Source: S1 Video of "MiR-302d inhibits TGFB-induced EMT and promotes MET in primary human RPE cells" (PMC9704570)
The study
The authors culture hRPE cells from enucleated eyes of two patients, transfect them with miR-302d before or after adding TGFB1, a growth factor used to induce epithelial-mesenchymal transition, and examine cell shape, marker proteins, migration and signalling.

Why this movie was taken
It is the live record of cell shape in cells transfected first and given TGFB1 (10–20 ng/ml) 24 h later. Left panel: negative-control miRNA mimic (NC) + TGFB1. Right panel: miR-302d + TGFB1. Phase contrast, 4x objective, no fluorescent marker; the panels show different wells. Images were taken every 30 min. A small clock at the top right of each panel starts at 0.00, the start of the TGFB1 recording, and appears to reach about 63 h; the last reading is hard to make out. The paper describes recording for 120 h, so this file seems to cover only part of it. Scale bar 1000 µm.

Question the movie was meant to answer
How do the shape and arrangement of the cells develop over time under TGFB1, and does this differ between control and miR-302d transfection?

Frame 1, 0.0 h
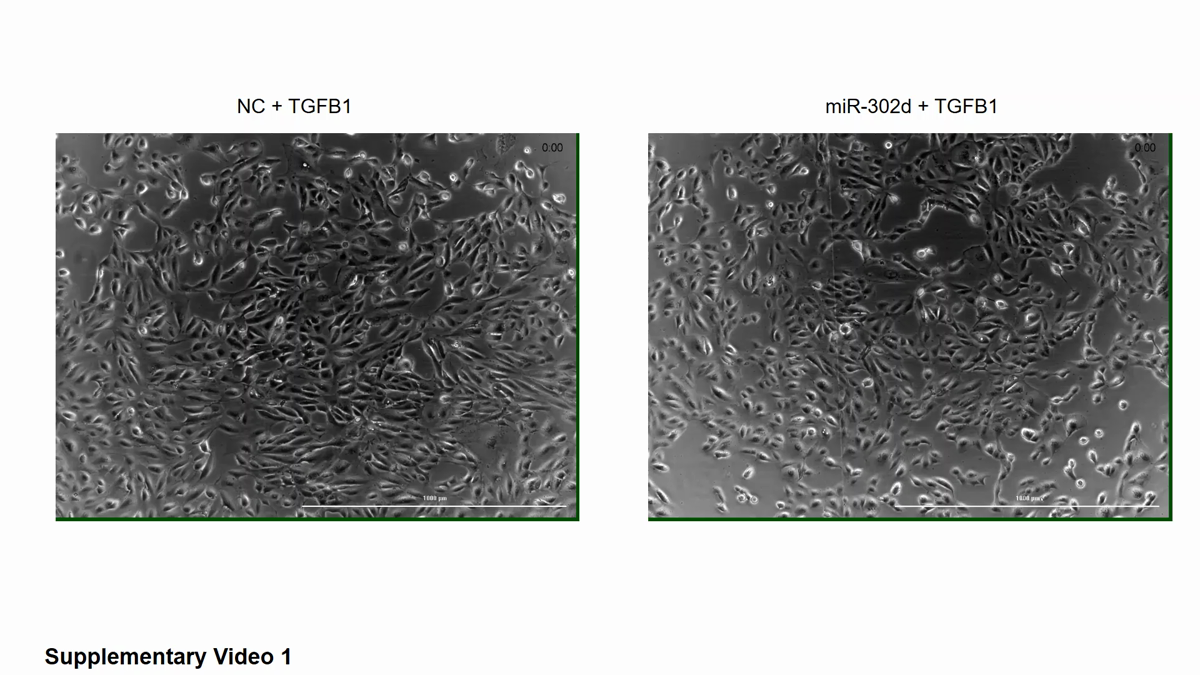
Retinal pigment epithelium in the eye is a single sheet of polygonal cells held together by junctions, which seals the outer blood-retina barrier and supports the photoreceptors. TGFB1 can break up this state: in other work its receptors, TGFBR1 and TGFBR2, phosphorylate SMAD2/3, and the cells lose junctions, build actin stress fibres and matrix, and become elongated and contractile, as in retinal and subretinal scarring. MicroRNAs of the miR-302 family repress target mRNAs, reportedly including TGFBR2, so cells loaded with miR-302d 24 h earlier may respond less to the ligand. The movie tests whether their shape and arrangement then diverge from control.

At the start of TGFB1 recording, neither culture is a closed cobblestone sheet. Many control cells are already spindle-shaped and lie parallel in local streams, with cell-free gaps and some rounded, phase-bright cells that may be dividing or loosely attached. This elongation cannot yet be a TGFB1 response; low-density primary culture probably favours it. The miR-302d cells look somewhat shorter and less aligned, with wider gaps. A day of miR-302d could contribute, but so could uneven seeding or survival after transfection, so later differences must be judged against these unequal starting points.

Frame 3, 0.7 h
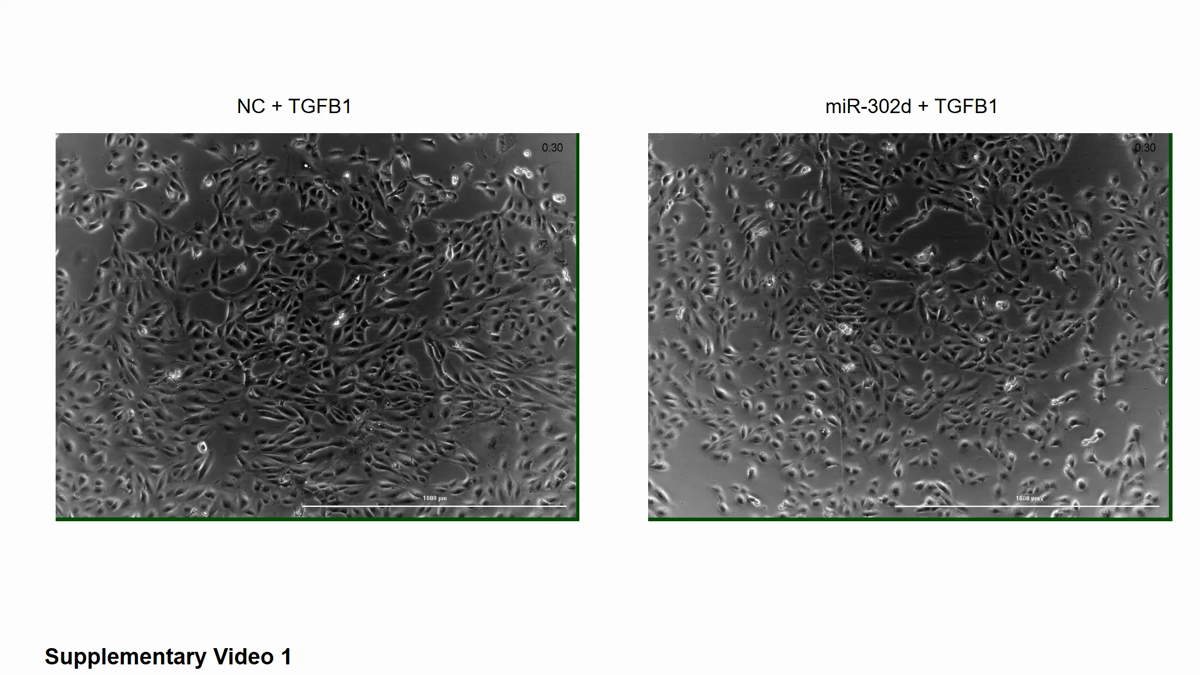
Cells in both wells rapidly readjust their attachment and tension, with the clock advancing only 30 min. In the control, many of the rounded, phase-bright cells among the upper gaps now look flatter, while central cells pack into a more compact mesh. Several gaps there have opened or gained smooth, concave edges, as expected where cells pull between adhesion points, probably through actomyosin cables. The lower spindle streams persist. The miR-302d cells shift similarly: many look short and compact, and fewer are bright and round.

This is too early for a completed epithelial-mesenchymal transition, which needs new transcription and protein turnover over many hours. SMAD2/3 may already be phosphorylated, and TGFB1 can activate Rho within minutes in other cells, but neither is visible here. Since both wells change, recovery from medium exchange or cooling is at least as likely; a focus shift may exaggerate the loss of bright halos. No miR-302d-specific response is evident yet.

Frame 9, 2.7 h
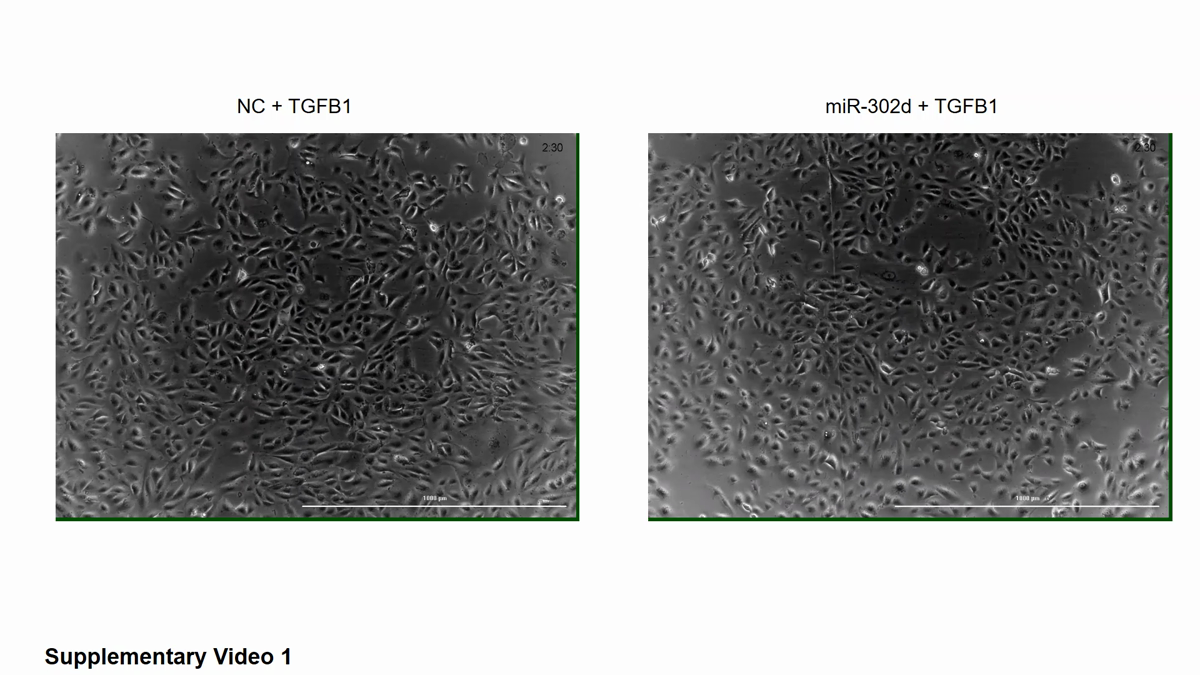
Cells in both wells are now spreading and moving apart, relaxing the tense mesh seen at 0.7 h. In the control, the long parallel streams loosen into shorter, less aligned cells, and the smooth concave gap margins break up as cells move into the spaces. In the miR-302d well, most bright, rounded clusters have flattened or dispersed within the first half hour or so. Cells then spread more evenly through the sparse lower region and narrow the large central gap, though it stays open. A few rounded cells appear anew beside it, perhaps dividing or losing adhesion.

Rac- and Arp2/3-driven protrusion with new integrin adhesions would suit this speed. The control's loss of elongation runs opposite to the expected mesenchymal change, and because both wells do the same, recovery from handling remains the likeliest cause. An early TGFB1 effect on motility cannot be excluded without an untreated well. Coverage is now more alike, but shape is not: typical cell bodies are about 2.1 times as long as wide in the control and 1.8 times with miR-302d, against 2.3 and 2.0 at the start. The starting difference in elongation therefore persists through the recovery, and miR-302d has no clear separate effect yet.

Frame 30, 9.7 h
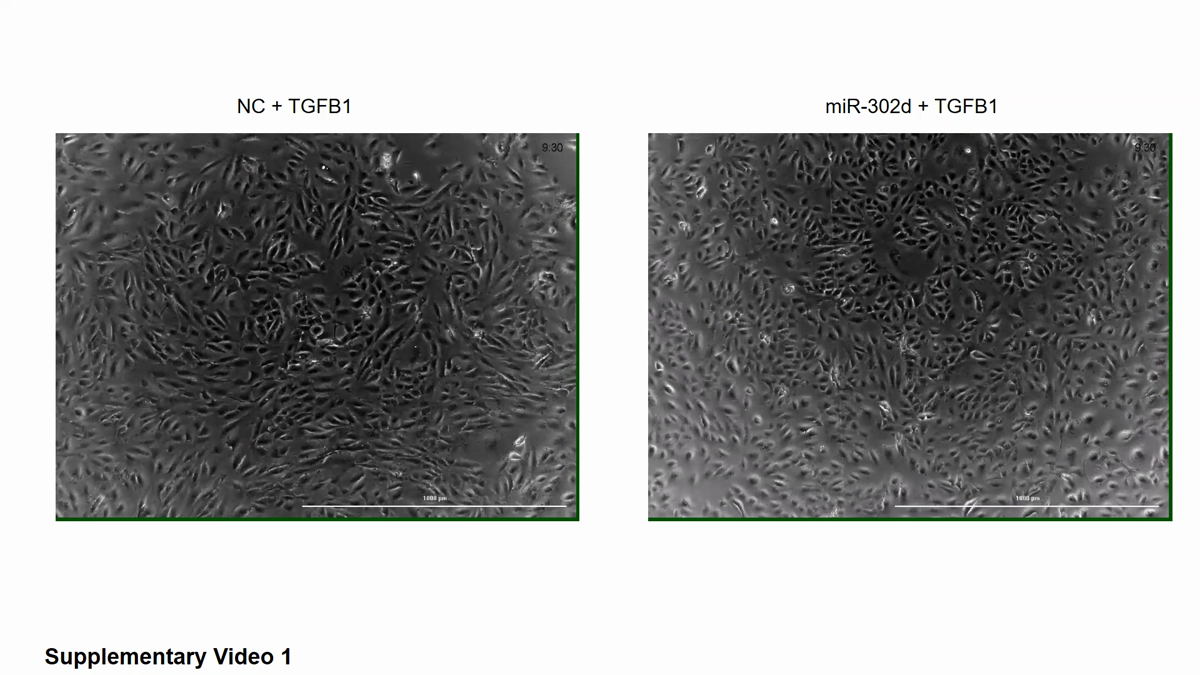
The two cultures now move further apart in shape and order. Control cells lengthen again, regaining about the elongation they had at 0 h, and from about 6 h they form long streams that curve around the crowded centre and run side by side below it. The miR-302d cells instead become more closely packed, with roughly one sixth more visible cell centres at 9 h than at 3 h while the control count hardly changes. Most stay short, and around the upper centre they form a polygonal mesh with little shared direction.

Cells from the margins enter the large miR-302d gap and largely fill it by about 6-7 h, so these cells remain motile. The smaller clear area left by 9.7 h surrounds a very flat cell present since the start, and may partly be its thin lamella. Scattered bright, rounded cells come and go in both wells, perhaps dividing.

This timing would allow SMAD-driven transcription and stress-fibre assembly in control cells, with miR-302d probably dampening them. Crowding can align spindle-shaped cells, but here the well that gains cells is the one that stays disordered. The control did start more aligned, so the difference is suggestive and does not establish epithelial-mesenchymal transition.

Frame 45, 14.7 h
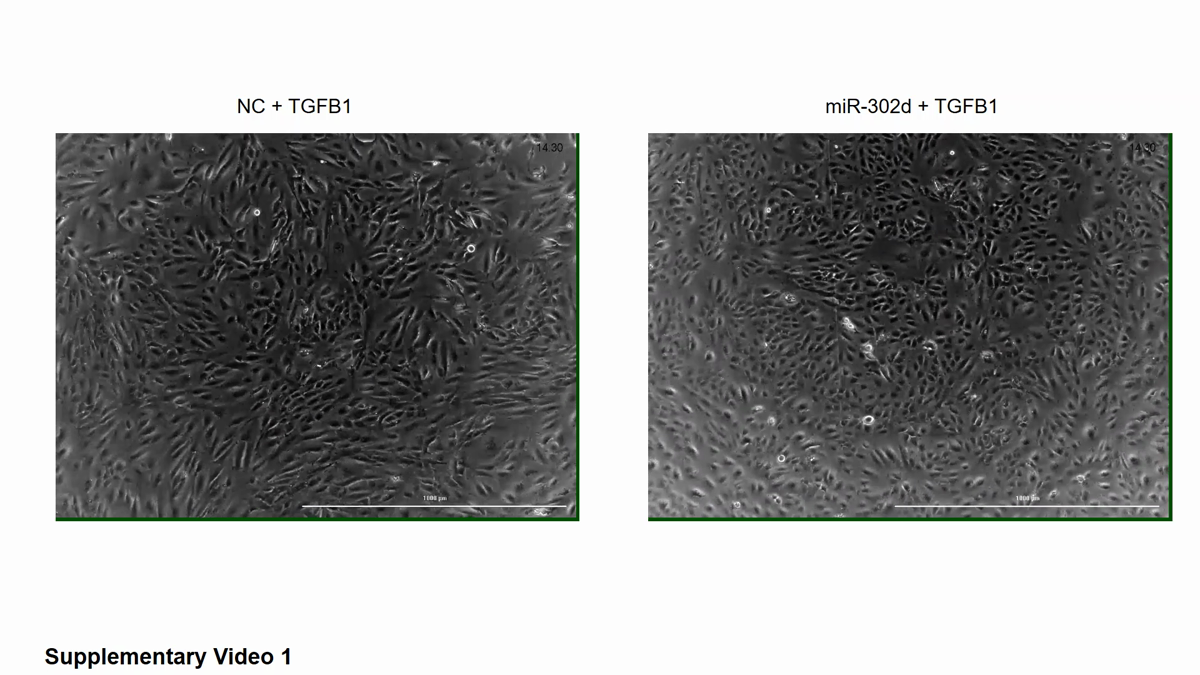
The two cultures now differ more clearly in how they become confluent. Control cells stay long and join into broader streams and fan-shaped arrays that meet at different angles, closing most remaining gaps, while a compact mesh persists at the centre. The miR-302d cells become a denser layer of mostly short cells, with roughly a tenth more visible cell centres at 15 h than at 9 h. Elongated cells do line up beside the flat cell, whose clear surround shrinks but persists, so local alignment is not blocked.

Across this interval, miR-302d cells round up at scattered sites, without a clear wave and about three times as often as control cells. Most are bright for an hour or less, and a few appear next as two touching bodies, near 11.5 and 12.5 h, which shows division; some stay round for hours and may be detaching. Division therefore probably feeds the rising density, together with entry from outside the field. In ARPE-19 RPE cells, miR-302d-3p mimic promotes cell-cycle progression by repressing the cell-cycle inhibitor p21 (PMC5906557), so miR-302d may both sustain division and limit SMAD-driven elongation. Density alone could also keep cells short, and junction or SMAD changes cannot be seen here.

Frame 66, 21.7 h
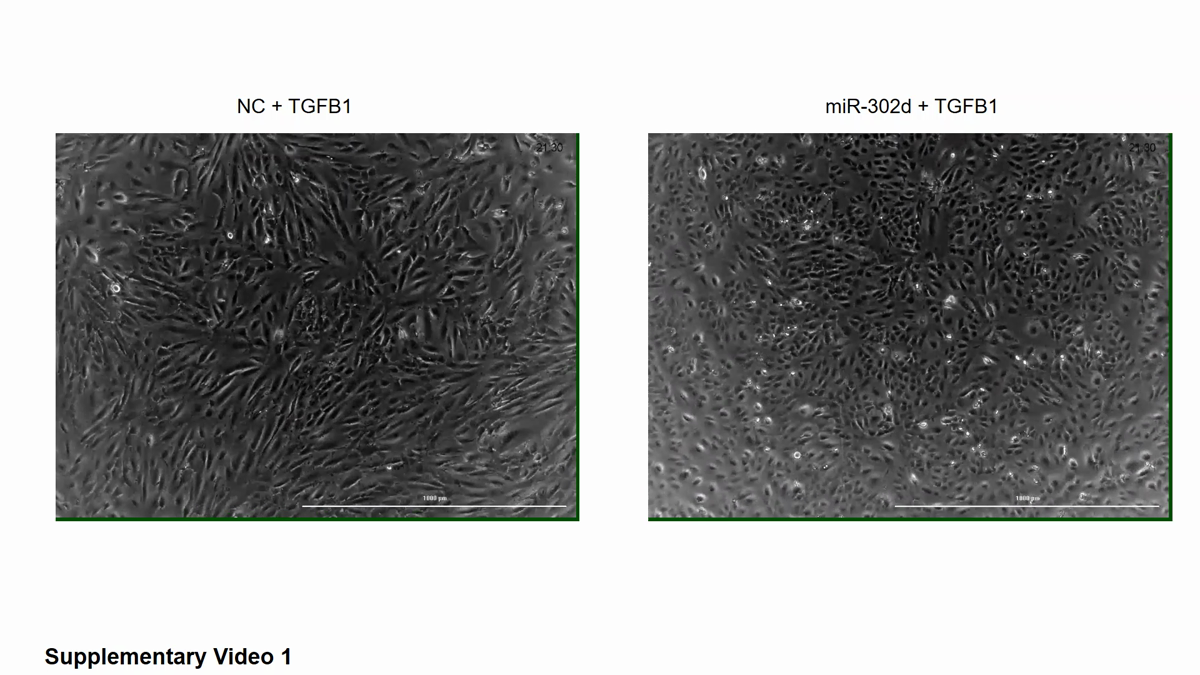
Control cells continue to lengthen and combine into broader, coarser streams. Below the centre, neighbouring cells now share a direction over long distances, and streams invade the compact central mesh, leaving only a remnant. Continued stress-fibre and matrix assembly under TGFB1 would suit this slow change, although contact guidance among already elongated cells could also extend the order.

Most miR-302d cells stay short, with mixed orientations. Bands of elongated cells also form at the upper centre as the flat cell's clear surround is divided and narrowed, so elongation is limited rather than abolished.

From about 18 h, small, irregular bright bodies accumulate across the miR-302d layer, many in clusters that remain for hours. This looks more like blebbing, dying or extruded cells than mitosis, which gives smooth, brief rounding. Crowding, TGFB1-induced apoptosis or mimic toxicity could cause it. Brief rounding continues at a similar rate, yet the density of cell centres, which rose until about 15 h, now levels off. Cell loss may therefore be offsetting division, or crowding may be slowing it.

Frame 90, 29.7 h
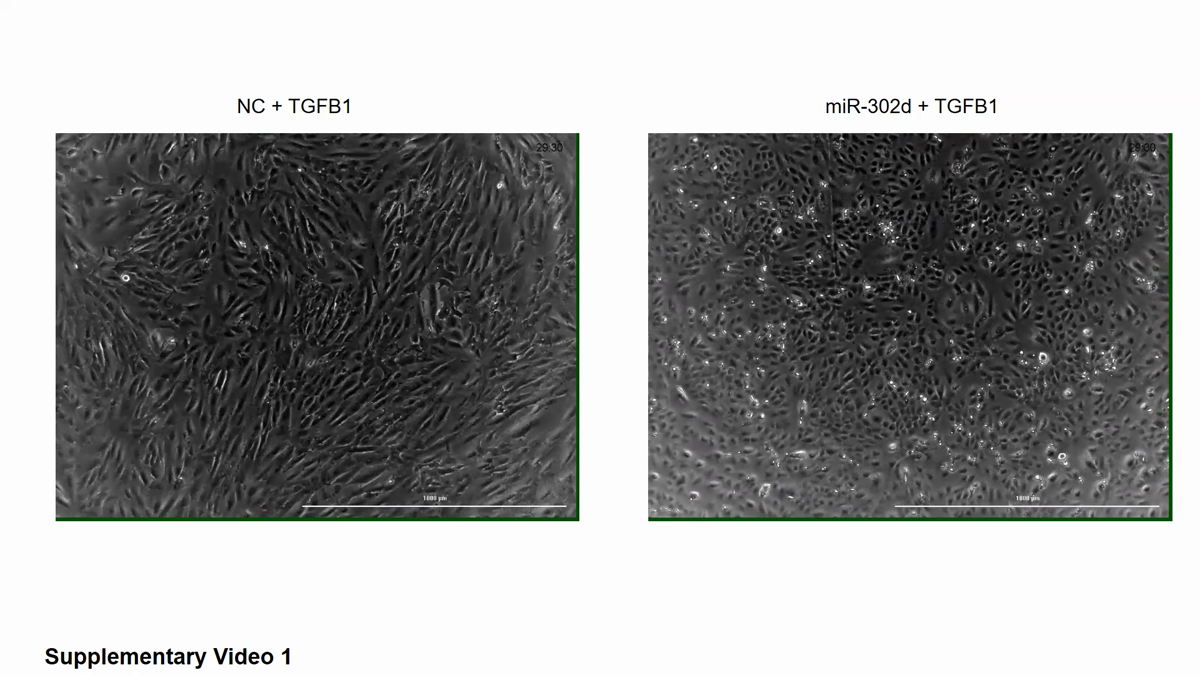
Control cells complete the shift from local bundles to a nearly continuous spindle-shaped layer. A compact patch still persists at the centre, but its cells become slender and begin to share a direction, and streams above and below it join into steeper, longer arrays. A few cells right of centre bunch into a tight bundle, perhaps through local contraction. TGFB1-driven stress fibres and matrix would suit this, with contact guidance spreading the alignment.

Most miR-302d cells stay short and polygonal. The elongated bands at the upper centre shorten or disperse by about 27 h, while cells elsewhere curve around a small whorl. Elongation here therefore seems local and reversible, probably shaped by flat neighbours and open space.

Small bright bodies keep accumulating in clusters across this layer, supporting death or extrusion. No large holes open and cell density stays nearly level, so division or spreading neighbours probably make up for lost sites. Control cells receive TGFB1 too but show few such bodies, so TGFB1 alone is a poor explanation. In ARPE-19 cells, miR-302d-3p mimic caused no detectable apoptosis (PMC5906557), so crowding or transfection differences are at least as likely as a direct miR-302d effect.

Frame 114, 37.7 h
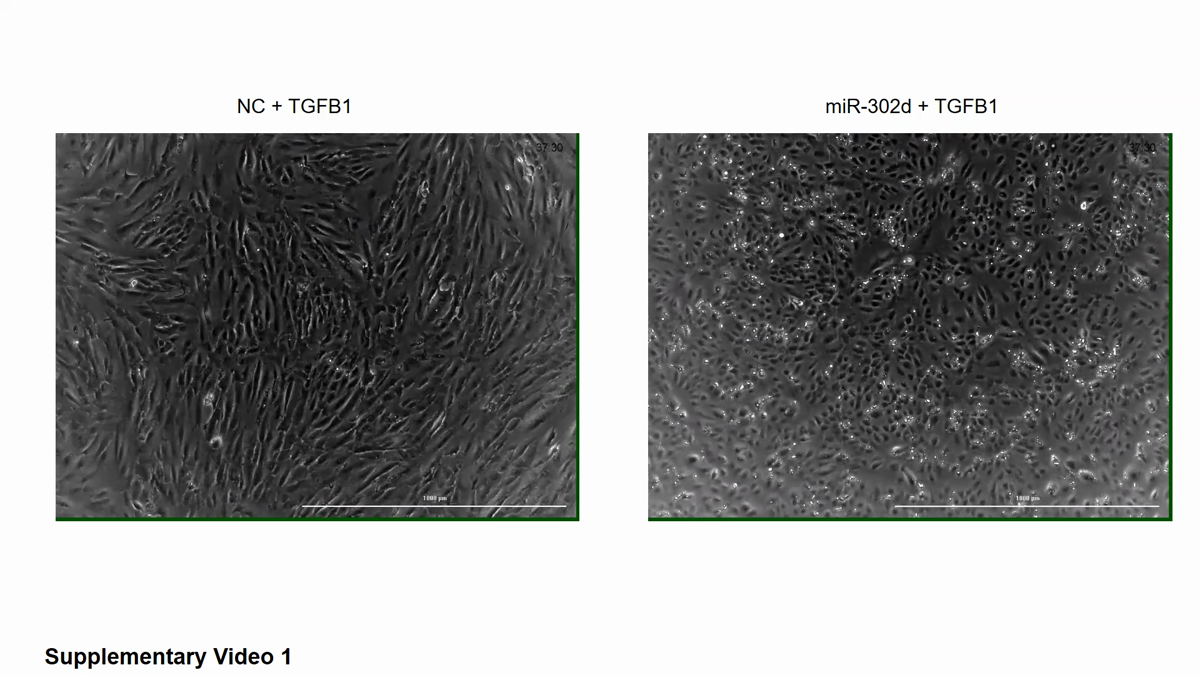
Control cells keep their spindle shape but reorganise how they share direction. Below and through the centre, oblique streams turn steeper and join into long, nearly parallel arrays, while cells at the left form a converging fan. Typical control cell bodies are now nearly three times as long as wide. The tight bundle right of centre shifts and partly splits by 37.5 h, but its cells stay gathered at the same place, so local contraction may ease without having ended. The layer therefore stays motile, with elongated cells realigning by contact guidance and probably by pulling on shared matrix; sustained TGFB1 signalling could maintain this state.

Most miR-302d cells remain short, without long-range order. From about 32 h, smooth, thin areas widen again around the flat cell at the upper centre, and by 37.7 h cells in the former whorl are more widely spaced. Bright bodies keep accumulating in persistent clusters, so cells are probably being lost while survivors spread to keep the layer closed. Some cells beside these areas lengthen, but most stay short even where spacing widens, which makes density alone a weaker explanation for their shape, although cell death still complicates a purely protective reading of miR-302d.

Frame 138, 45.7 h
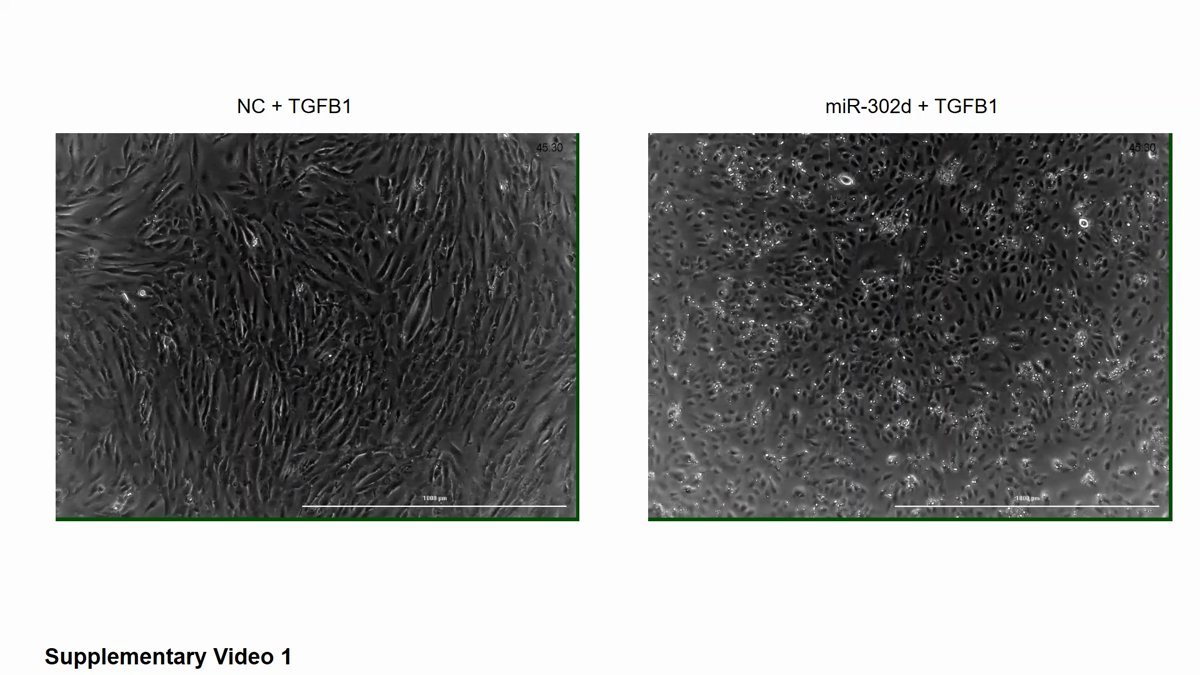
Control cells stay long and keep their field-wide alignment, but right of centre the layer parts locally. From about 41 h, beside the persistent bundle, a smooth patch opens with a sharp, bright, concave margin, while the bundle draws tight again and neighbours lie alongside; the patch is still there at 45.7 h. Contraction between aligned cells could open such a gap, as stress fibres would allow, though a very flat cell may occupy it. Below the centre a few steep rows take more varied directions, and the left fan shifts but persists. Elongation and order thus hold in a motile layer, as sustained TGFB1 signalling would allow, though SMAD activity is unseen.

The miR-302d layer now seems to redistribute its bright bodies more than add to them. Many scattered ones fade or gather into compact clusters that hold their place for hours, including those bordering the flat cell. Neighbours may be engulfing remains, although miR-302d-3p mimic reduced phagocytosis in ARPE-19 cells (PMC5906557), so slow clearance would not surprise. Cell movement could also gather debris, or the clusters could be vacuolated, dying cells. Visible cell centres become somewhat fewer, but survivors stay mostly short without opening holes. A few elongated groups form right of centre, but no long streams follow.

